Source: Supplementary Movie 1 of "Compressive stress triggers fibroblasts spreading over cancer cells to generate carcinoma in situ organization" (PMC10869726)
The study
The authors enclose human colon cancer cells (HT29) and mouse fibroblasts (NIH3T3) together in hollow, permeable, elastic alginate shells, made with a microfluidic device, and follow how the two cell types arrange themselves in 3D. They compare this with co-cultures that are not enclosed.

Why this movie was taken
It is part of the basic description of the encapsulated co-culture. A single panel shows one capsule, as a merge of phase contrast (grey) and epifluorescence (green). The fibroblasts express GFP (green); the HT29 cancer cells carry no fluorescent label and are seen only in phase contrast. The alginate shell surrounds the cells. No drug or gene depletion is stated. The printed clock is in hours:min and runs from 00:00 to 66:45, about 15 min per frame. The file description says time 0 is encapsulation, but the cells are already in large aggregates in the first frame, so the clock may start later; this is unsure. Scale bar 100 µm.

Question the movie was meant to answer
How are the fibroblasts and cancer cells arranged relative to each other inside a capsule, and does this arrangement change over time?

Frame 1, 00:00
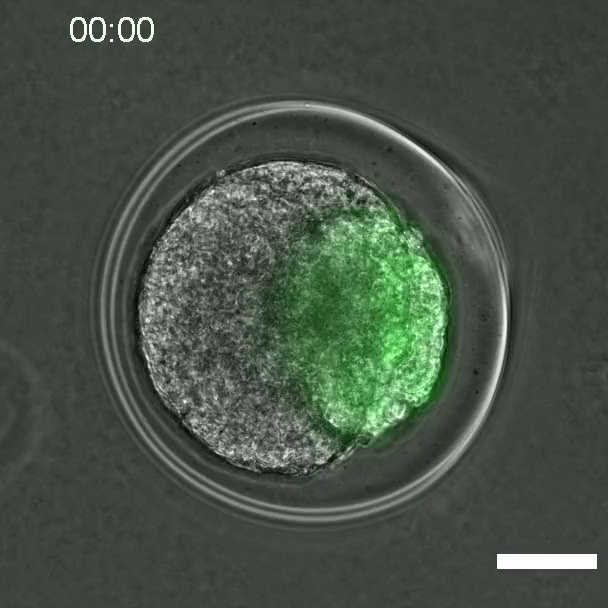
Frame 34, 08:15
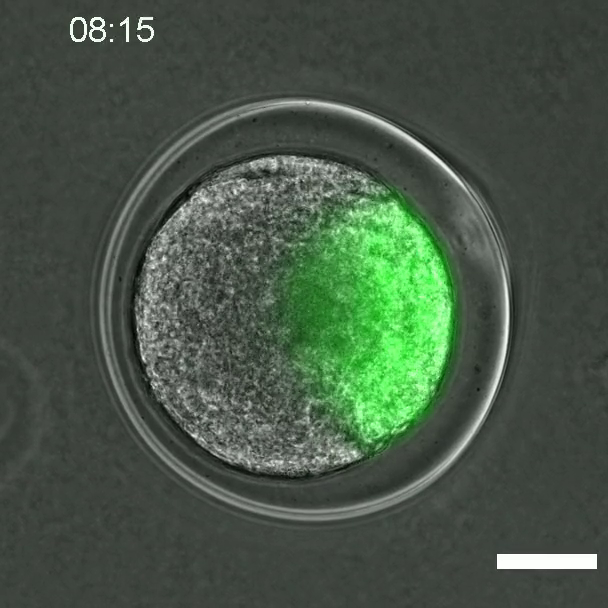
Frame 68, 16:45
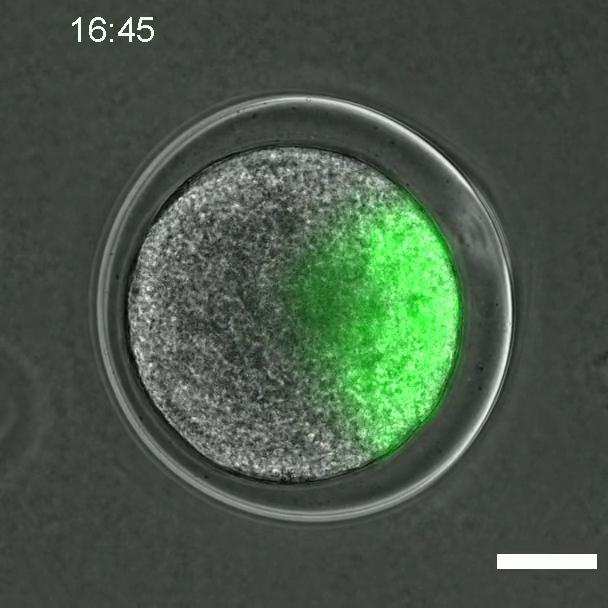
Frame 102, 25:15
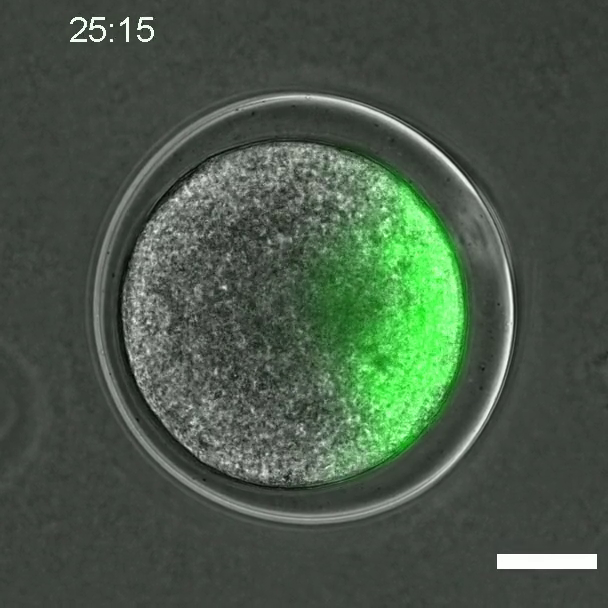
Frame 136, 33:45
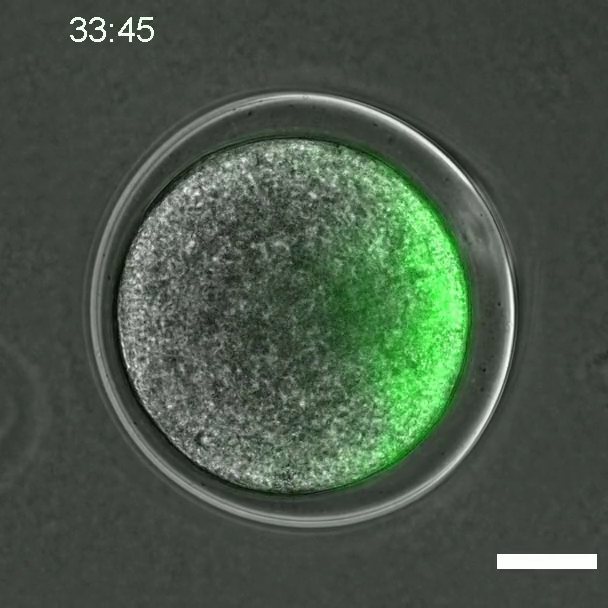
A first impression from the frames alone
The fibroblast-HT29 interface reverses its curvature. Seen: at the start the fibroblast lobe bulges into the HT29 mass with a rounded inner face. Around 16:45-25:15 the edge of the bright GFP territory is close to a straight chord, and by 34-42 h much of it runs roughly parallel to the wall, so the HT29 side is now the bulging body. Inference: for liquid-like tissues, a curvature change implies a change in the balance of interfacial tension and internal pressure. HT29 growth pressure may overtake fibroblast cohesion near confluence. The engulfment tendency would also flip, from HT29 partly surrounding fibroblasts to fibroblasts partly surrounding HT29.

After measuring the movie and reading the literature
Fibroblast boundary flattens and inverts as it wraps tumour
In two of two filmed capsules, the edge between a fibroblast lump and a cancer-cell ball went from bulging into the cancer to flat or slightly caved the other way as fibroblasts crept along the wall, a change the source paper already draws and models.

Untested first: these movies hold no growth arrest, no tension or pressure measurement and no 3D stack of this capsule. Cause is therefore inferred, and the counts are two confined capsules and one released capsule.

The first reader saw the fibroblast lump bulge into the HT29 mass, straighten, and give way to a bulging cancer side. The loss of the bulge is seen in 2 of 2 confined capsules. In Movie 1 the central bulge falls from about +0.8 of the half-chord to about zero by 40-44 h and to slightly negative after 48 h, at all four contours from 0.3 to 0.6 of peak GFP. A measure that omits the edges ends nearer zero, and the brightest contours have no stable sign.

I tested the obvious objection with simulated widefield projections. Projection makes a flat interface look convex and a true crescent look nearly flat; it never made a convex or flat one look concave. The late negative sign is thus probably real and underestimated, and true flatness may come at about 23-36 h. This favours the reader's timing more than my first draft did. In the image, however, the edge is not parallel to the wall at 34-42 h. Slow capsule rotation remains untested.

Movie 3, a two-photon slice of a second capsule, gives about +0.5 falling to -0.3 or lower with wrapping edges. With thin layers removed it ends at about zero. So the tongues along the wall carry the inversion; the thick middle flattens. In Movie 2, with the shell dissolved, fibroblasts gather back into a lobe.

The best account is that fibroblasts come to wet the wall. In the paper's two-liquid geometry a shrinking fibroblast share at constant contact angle makes fibroblasts bulge more, not less, so HT29 growth alone would act in the wrong direction. Growth pressure is better placed as an upstream trigger, supported by the paper's mitomycin C test. The liquid picture is incomplete: fibroblasts move in chains and measured tensions do not predict wrapping.

This is in the source paper. Figure 5a,e draws a convex cap becoming a crescent; Supplementary Figure 3b shows cap-to-crescent cartoons along the tension axis; Supplementary Note 2 states that the interface radius changes sign. I found no plotted time course of curvature in the parts opened, which included all five main figures. What is left as new is a rough time course in two capsules and, in one slice, an inversion confined to the edges. Verdict: real, ordinary for this system, already reported.

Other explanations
1. HT29 growth pressure directly bowing the interface, as the reader proposes (about 20%). For: in the Movie 3 slice HT29 area rises 63,700 to 102,000 px while fibroblast area stays near 58,500. Against: fixed-angle geometry goes the other way; the middle ends about flat. That geometry assumes uniform pressure in each tissue, so it does not exclude active growth stress. No pressure difference between the two tissues was measured.

2. Imaging artefact (about 5% for the flattening; about 20% for the late sign change in Movie 1, lowered from 40% because projection biases toward convex). For: small final values, threshold dependence, uneven GFP, loss of light from depth. Against: two-photon slice of a second capsule. A slow rotation of the capsule during the movie could mimic part of the flattening (tilt alone shifts values by about 0.1-0.25); not tested in Movie 1.

3. Notch filling as two rounded spheroids reach confluence (contributes early). Notches visible to about frame 40; most flattening comes later.

4. Loss of fibroblast cohesion or contractility. Against: blebbistatin or Y-27632 left wrapping timing unchanged (Suppl. Fig. 2b, n = 60); N-cadherin, fibronectin and fibroblast myosin IIA depletion hindered it (Fig. 3b,d; Suppl. Fig. 3e).

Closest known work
Nearest: PMC10869726 (source, opened). Same event, same contact-angle account, same pressure dependence. Left as new: only a rough time course of the bulge in 2 capsules.

PMC10618488 (opened, searched passages): CAF rings slide over cancer clusters and deform them into buds by contraction; no capsule, no interface inversion in those passages.

PMC13684131 (opened, searched passages): surface tension of tumour-CAF spheroids places CAFs in the core, not the shell; agrees tension alone does not give wrapping; cites the source.

PMC10403547 (opened, searched passages): cell segregation set by tissue surface tension; no confinement or curvature reversal in those passages.

PMC7067790 (abstract; term search of text returned no match): Janus to core-shell transition in liquid droplets.

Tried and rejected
First aggregate masks leaked to the capsule shell; first circle fits drifted late; replaced. Contours at 0.7-0.8 have no stable sign and the 0.2 contour jumps to the rim. My earlier statement that the reader dated the chord too early is softened: the projection test shows a flat interface reads positive. My earlier novel case on the time at which the contact angle passes 90 degrees is dropped, because those angles are biased by projection. Movie 2 colour-map segmentation is crude, used for direction only. Seven searches found no separate report of interface inversion in tissues. Source text was opened in a check, before checks, so these were not blind.

